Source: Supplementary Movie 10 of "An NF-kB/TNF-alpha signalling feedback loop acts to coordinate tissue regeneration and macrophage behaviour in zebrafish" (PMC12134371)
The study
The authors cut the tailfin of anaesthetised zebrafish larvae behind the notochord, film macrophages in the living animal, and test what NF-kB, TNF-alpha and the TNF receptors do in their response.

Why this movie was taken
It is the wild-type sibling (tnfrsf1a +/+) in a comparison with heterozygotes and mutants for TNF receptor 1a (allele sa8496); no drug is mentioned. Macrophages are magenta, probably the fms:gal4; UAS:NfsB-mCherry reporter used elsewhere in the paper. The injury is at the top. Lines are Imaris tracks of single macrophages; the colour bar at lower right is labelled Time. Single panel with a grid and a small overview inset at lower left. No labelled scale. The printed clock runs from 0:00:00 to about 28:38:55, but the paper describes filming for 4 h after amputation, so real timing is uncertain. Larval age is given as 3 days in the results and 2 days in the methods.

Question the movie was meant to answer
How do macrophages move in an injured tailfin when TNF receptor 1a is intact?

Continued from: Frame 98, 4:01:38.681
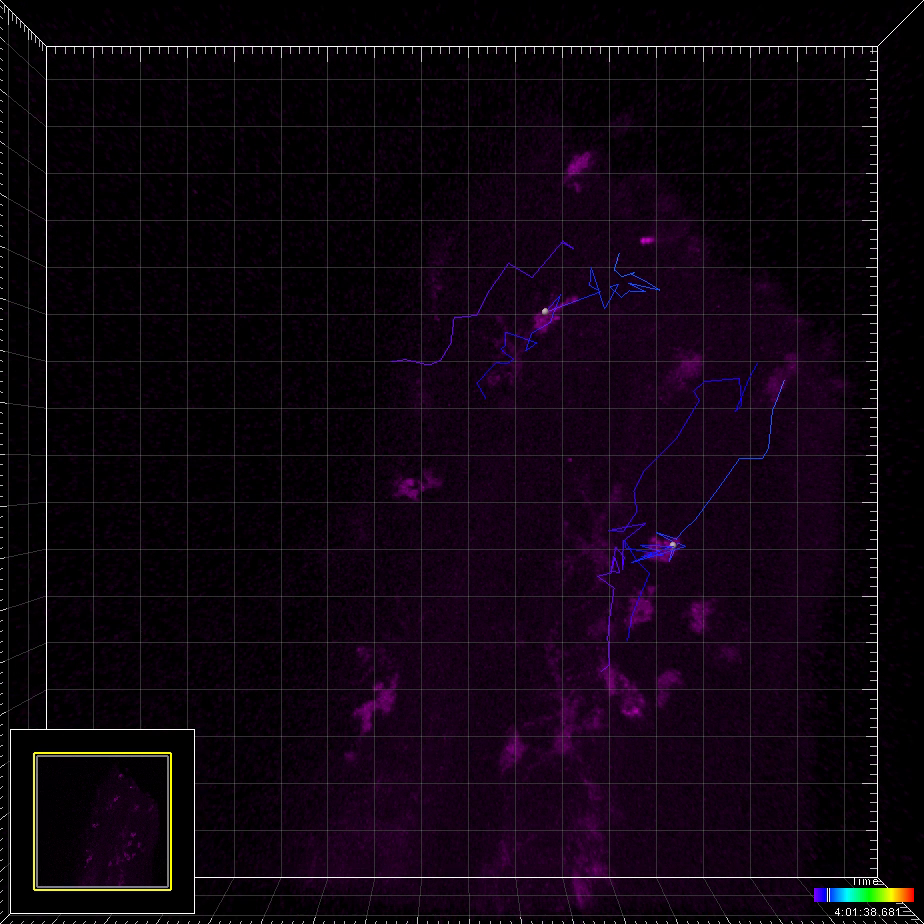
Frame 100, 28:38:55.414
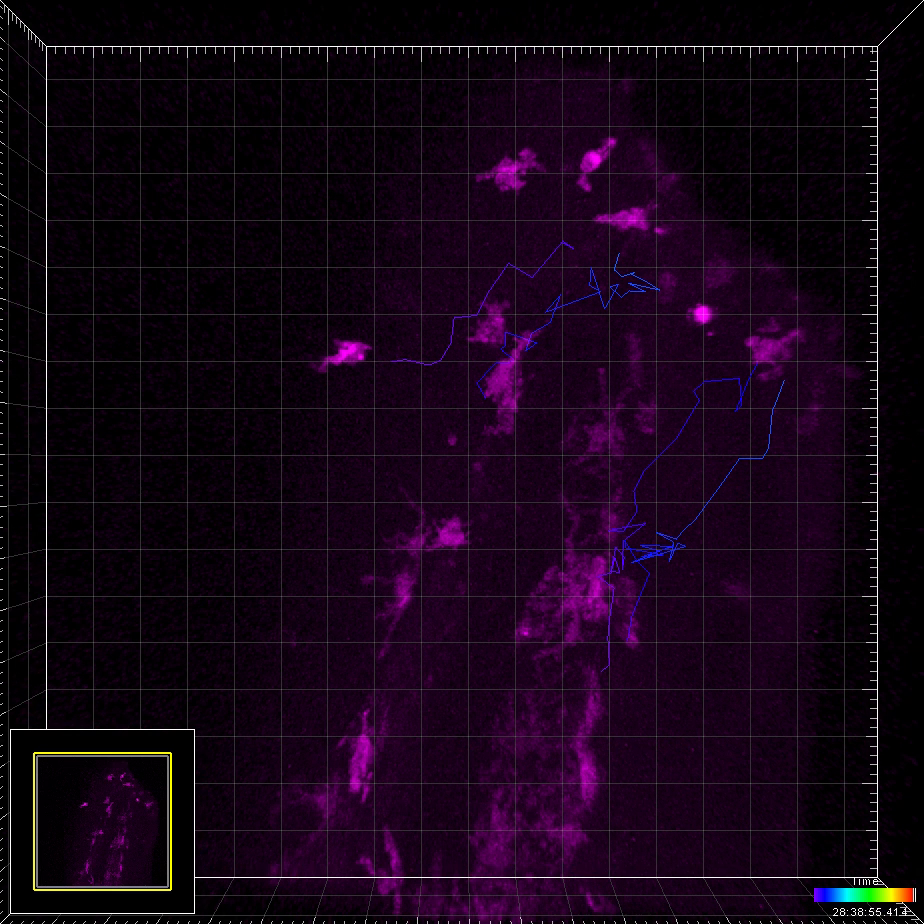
The wound region holds more macrophages in this single late image, which follows a gap of more than a day on the clock. About eight large cells lie in the outer fin, against about six at four hours, and still form no dense band. Macrophages must have arrived, multiplied there or switched on more reporter in between, and the gap hides which. Three large branched or elongated cells occupy the outermost fin, with others along both sides; their processes suggest they are still exploring. A bright, smooth round cell could be resting, debris-laden or dying, and cannot be matched to the earlier compact one.

The finished tracks show that the macrophage at the shuffling site escaped in a directed run woundward and toward the fin edge, so its trapping was temporary. The one behind the original leader crossed toward the margin, then searched there. By their time colour both tracks end a little after five hours, so later behaviour and cell identities are unknown.

Behind them, elongated cells and a broad, mesh-like patch line two routes from the trunk. A faint, stationary labelled network already lay along the mesh's route in the first hours, so part of it is probably not migrating macrophages; fms reporters also label xanthophores, pigment cells of the skin (PMC4596833). The tissue extends slightly farther outward, but a stationary mark farther back has moved outward at least as far, so a shift of the larva explains it without regrowth.

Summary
Macrophages patrol the fin and, from other work, follow damage cues by actin-driven crawling. In this wild-type larva, about a dozen scattered labelled cells or patches are present at the start. By 0:29 some crawl woundward at different times, while others stay put. One reaches the margin early in the interval ending at 1:32 and rounds up, sends a process toward a compact neighbour and withdraws it, then reaches the outermost tissue by 2:39. A second reverses repeatedly until 1:32, then runs almost straight woundward by 2:07 and explores near the fin edge. From 2:59 to 4:01 more cells advance along the fin side in stretch-and-contract cycles, while others search, stall or retreat. The outer fin still holds about six labelled cells at 4:01, as at the start. A single image at 28:38 shows about eight large ones there, and no dense band. The system probably works by each cell switching between polarised runs and local searching, so arrivals are slow and unsynchronised. Stationary cells drift about one cell length woundward over four hours as the fin shifts, so only larger movements show crawling. The first four hours match the filming time in the paper; nothing is shown between them and the last image.

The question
With TNF receptor 1a intact, macrophages move woundward individually and intermittently: directed runs alternate with pauses, reversals and local exploration, and some cells barely move. The four tracks all end nearer the wound than they began, but by 4:04 net displacement is only about 0.4 to 0.75 of path length. The 0:59–1:32 frames show one arrival, 2:07 the clearest directed run, and 3:44 a cell shuffling in place. The movie answers the question partly. It describes movement well, but speeds are unavailable without a scale, the few tracked cells may not be representative, and the late increase is seen in one image only. It cannot show whether the receptor causes any of this. The single heterozygous and mutant larvae filmed for the same comparison also gather macrophages at the margin within four hours, so these movies alone do not show that arrival needs the receptor. In other work, knocking down TNF receptor 1 spared early recruitment at 3 h but lowered macrophage numbers from 6 to 48 h (PMC5596562).

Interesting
Two tracked macrophages shuffled at nearly the same site (by 1:32 and 3:44) before running woundward. Faint, stationary branched labelled structures lie beside it; these, a matrix barrier, vessel, nerve or local cue could hold cells there. Confidence is moderate for the shared site, low for the cause. Labelling these structures and mapping pauses across larvae would test it.

The leading macrophage alternated between branched travel and rounding at the margin (1:32, 2:39). This could mean loss of gradient, or debris handling. Confidence is high for the shape changes, low for the meaning. An actin reporter with labelled debris or neutrophils would separate polarity loss from engulfment.

By 28:38 a mesh-like patch and elongated cells lined two routes from the trunk, and labelled cells looked brighter. A fainter stationary network along the mesh's route from the start favours xanthophores, which fms reporters can label (PMC4596833), for part of it; macrophage gathering or stronger reporter expression could add to it. Confidence is high that labelled area increased, moderate that part is stationary cells. An mpeg1 reporter with a xanthophore marker, plus uncut controls to exclude normal development, would test it.

